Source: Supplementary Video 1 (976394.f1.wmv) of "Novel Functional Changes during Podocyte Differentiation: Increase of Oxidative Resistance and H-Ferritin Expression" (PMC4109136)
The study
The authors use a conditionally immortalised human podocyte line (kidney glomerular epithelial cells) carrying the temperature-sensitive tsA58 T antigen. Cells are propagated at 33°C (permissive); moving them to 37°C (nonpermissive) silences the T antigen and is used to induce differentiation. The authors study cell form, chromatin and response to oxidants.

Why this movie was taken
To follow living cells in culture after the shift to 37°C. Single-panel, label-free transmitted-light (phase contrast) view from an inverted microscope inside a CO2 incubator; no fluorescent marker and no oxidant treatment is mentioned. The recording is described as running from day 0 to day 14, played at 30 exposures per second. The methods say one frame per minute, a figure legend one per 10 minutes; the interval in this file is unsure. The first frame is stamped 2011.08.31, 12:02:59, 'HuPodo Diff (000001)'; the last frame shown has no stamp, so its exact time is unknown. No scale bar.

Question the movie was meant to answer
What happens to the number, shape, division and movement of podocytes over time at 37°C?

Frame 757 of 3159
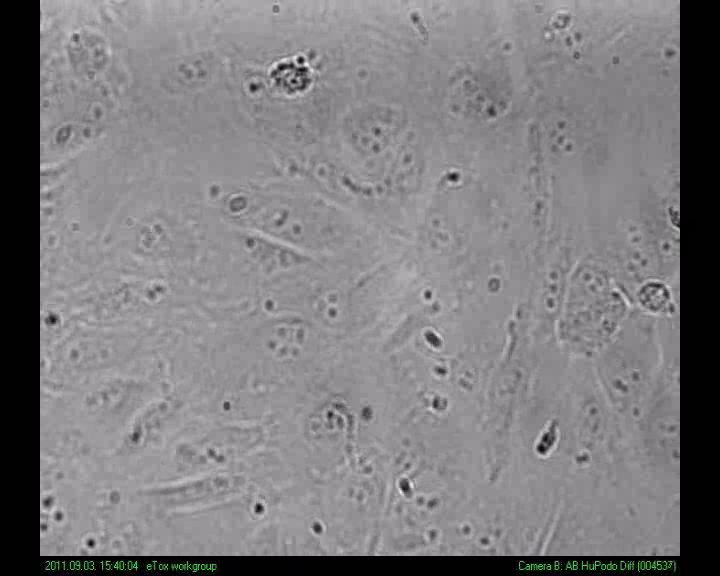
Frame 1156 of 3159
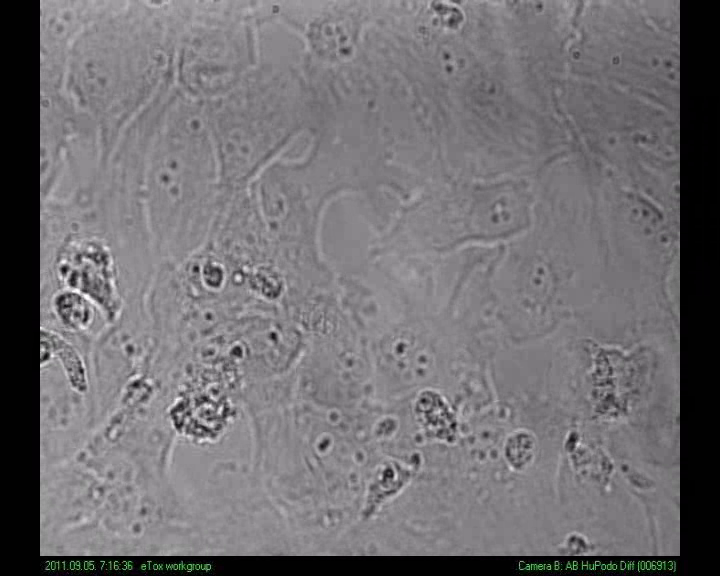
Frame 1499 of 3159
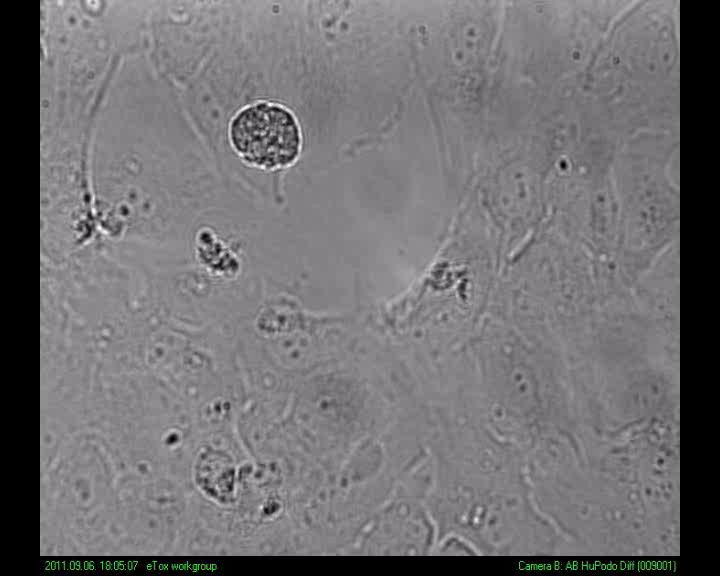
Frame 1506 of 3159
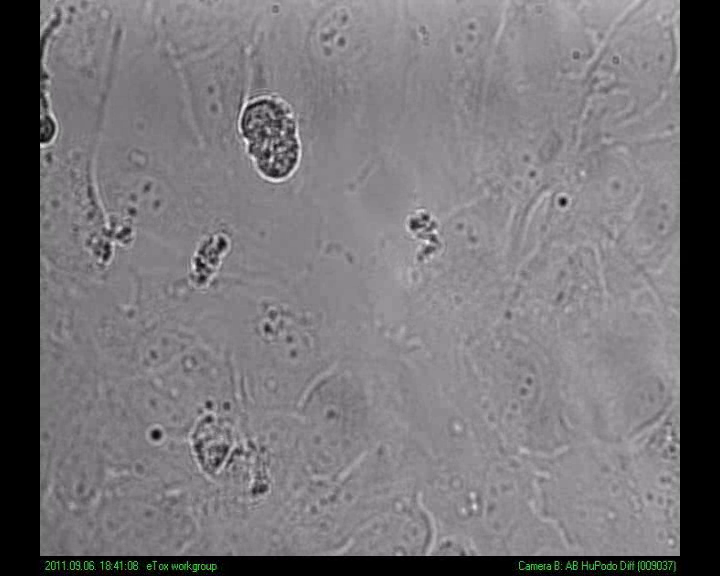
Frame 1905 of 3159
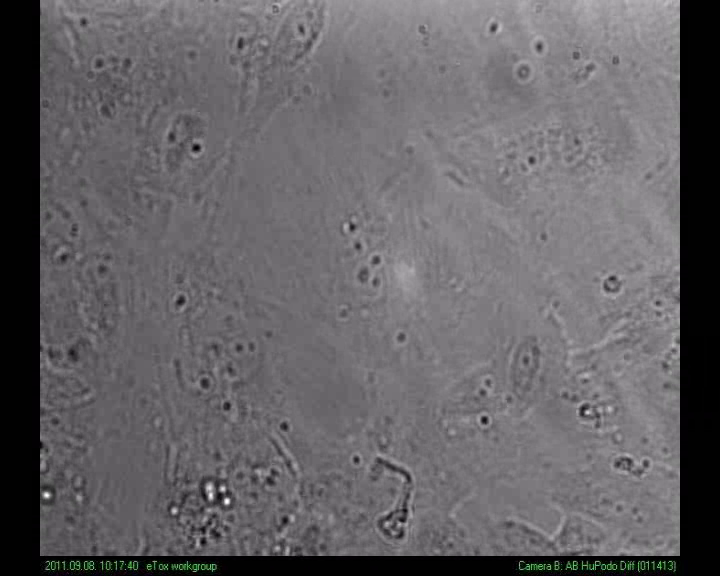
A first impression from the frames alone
Sudden losses of bodies recur on weekday mid-afternoons, suggesting scheduled medium changes. Seen: the grainy elongated body is last seen at 15:03 on 2 Sept; most dense bodies vanish between 15:03 and 15:39 on 5 Sept; a sphere and a granular oval vanish between 14:27 and 15:03 on 9 Sept as blurred bodies drift past; blurred bodies float by again shortly before frame 2927, about 15:30 to 16:40 on 12 Sept. The last two times assume the interval held after the stamp disappeared. Calendar: these days are Friday, Monday, Friday, Monday. Debris is also much thinner at frame 1714 (Wednesday 7 Sept, about 15:41) than at frame 1624. Inference: routine feeding washes off loosely attached cells and carries others in, including the ballooned cell. If so, late cell numbers, apparent deaths and the missing fate of many round bodies are partly a handling effect and not podocyte differentiation. Each feed is also a serum and osmotic stimulus.

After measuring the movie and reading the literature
Dish handling left repeated jumps in podocyte movie
In a two-week movie of kidney cells, the background jumped by nearly the same small distance on four Monday, Wednesday or Friday afternoons, probably because the dish was handled, but a large sudden loss of loose bodies is clear on only one afternoon.

Cells kept at 37°C for two weeks need fresh medium, and feeding can carry off dead or loosely held cells (established knowledge). The first reader took several sudden losses of bodies for such feeds. No feeding log, second movie or finer time sampling is available, so a medium change itself cannot be tested. What can be tested is whether losses are unusual and whether anything besides debris marks the same times.

As a pattern of losses the claim is weak. On one of five named afternoons, Monday 5 September, the fall in dense material is the largest of 526 steps, with 9 of 21 tracked bodies gone while sheet nuclei stay. On Friday 9 September an oval and a sphere go. On the other three afternoons one or two bodies go and the count is ordinary. Eight of the ten largest falls in dense area lie outside Monday, Wednesday or Friday afternoons. Thinning on Wednesday 7 September was gradual and preceded the abrupt event. Blurred floating bodies pass at night and at weekends too.

As a sign of handling the times are better supported. A faint out-of-focus background stays put for days, then jumps. On four of the five afternoons it moves about 15 pixels up and 15-19 right; seven of seven event-free comparisons show 0-1 pixel. The pattern does not repeat at that spacing. On Wednesday 7 September the cells move with it; at the other three times common motion of the cells is not established. Four of eight strong breaks fall in the afternoon windows, which cover 20 of 503 intervals, though the window was chosen after the fact. The other four are two lighting changes, one change of framing and an unexplained break early on Saturday 10 September.

The main difficulty is that the large loss and the jump do not coincide: Monday 5 September shows no displacement. I hold handling at the four jump times at about 85 %, and feeding on this routine at about 65 %. Both are inferred.

The wider claim, that late cell numbers reflect handling, is not supported. The published curve rises through the Wednesday and Friday events and falls from about day 10, and may come from another experiment. The paper mentions no feeding during recording. What remains is a caution for reusing this file: do not read the loss on 5 September as biology. It is a culture artefact, not a finding about podocytes.

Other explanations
1. Ordinary detachment, drift out of field or engulfment. For: 8 of the 10 largest falls in dense area are outside the afternoon windows; losses on Fri 2, Wed 7 and Mon 12 are ordinary by count. Against: Mon 5 fall is nearly twice the next. Likely for many single bodies; about 25 % for Mon 5. It cannot displace the background.
2. Vessel, lid or stage moved without feeding. For: displacement explained; displacement steps come without outlying loss. Against: regular days and hours, and Mon 5. About 20 %.
3. Lamp or exposure step. Smooth shading changes 9.4, 11.7 and 4.0 % at Thu 1 12:39, Fri 2 11:27 and Sat 10 06:06, against 1.3-3.1 % at afternoon events; Thu 1 and Fri 2 morning show displacement of only 1-2 px, so these two are lighting, not handling. Sat 10 stays unexplained.
4. Edit of the movie. True of the framing change at 2161->2167 (10,9 px), which makes one of the 8 breaks. Unlikely at others: stamps run on.
5. Blurred floating bodies as a sign of feeding: not specific; also seen Wed 22:53, Mon 06:06, Sun 03:42 and Tue 11:31.

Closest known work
Nearest opened: PMC4109136, the source paper. Same recording, reports deaths and falling cell number; says nothing of handling or feeding. Left as new: only the dating of background jumps and of one large debris loss in this file.
PMC3874297 (opened, passages): human podocyte line; no feeding schedule found.
PMC6838936 (opened): label-free tracking in long movies; no passage on medium change found.
PMC3152239 (abstract only): daily medium change for stem cells; feeding is routine, not measured as an imaging artefact.
PMC4632545 (abstract only): perfusion for uninterrupted imaging; other cells.
PMC8645964 (abstract only): podocyte death versus detachment in disease, not handling.
That feeding can remove loose cells is established bench knowledge.

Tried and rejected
Clock slips: stamp gains 3 s instead of about 0.5 s across 511->517 and 1231->1237, but not across 1723->1729, and about 2 s on a Friday evening; digits ghosted, so not used. OCR on the green channel failed. Whole-field correlation followed single bodies; replaced by tiles and by background medians. An early windowed shift used a global median and could have been biased; repeated with sensor marks masked, with controls and an alias check. Body tracker noisy: ranks Mon 5 only at the 95th percentile, and none of the 15 largest lost areas is at a named time. Brightness steps are common throughout. No focus jump distinct from loss of debris. Cell-layer correlation at the displacement vector: z 4.7 Wed 7; -0.3 Fri 2; 1.6 and 3.4 Fri 9; 3.4 Mon 12, not the best peak at the last three.

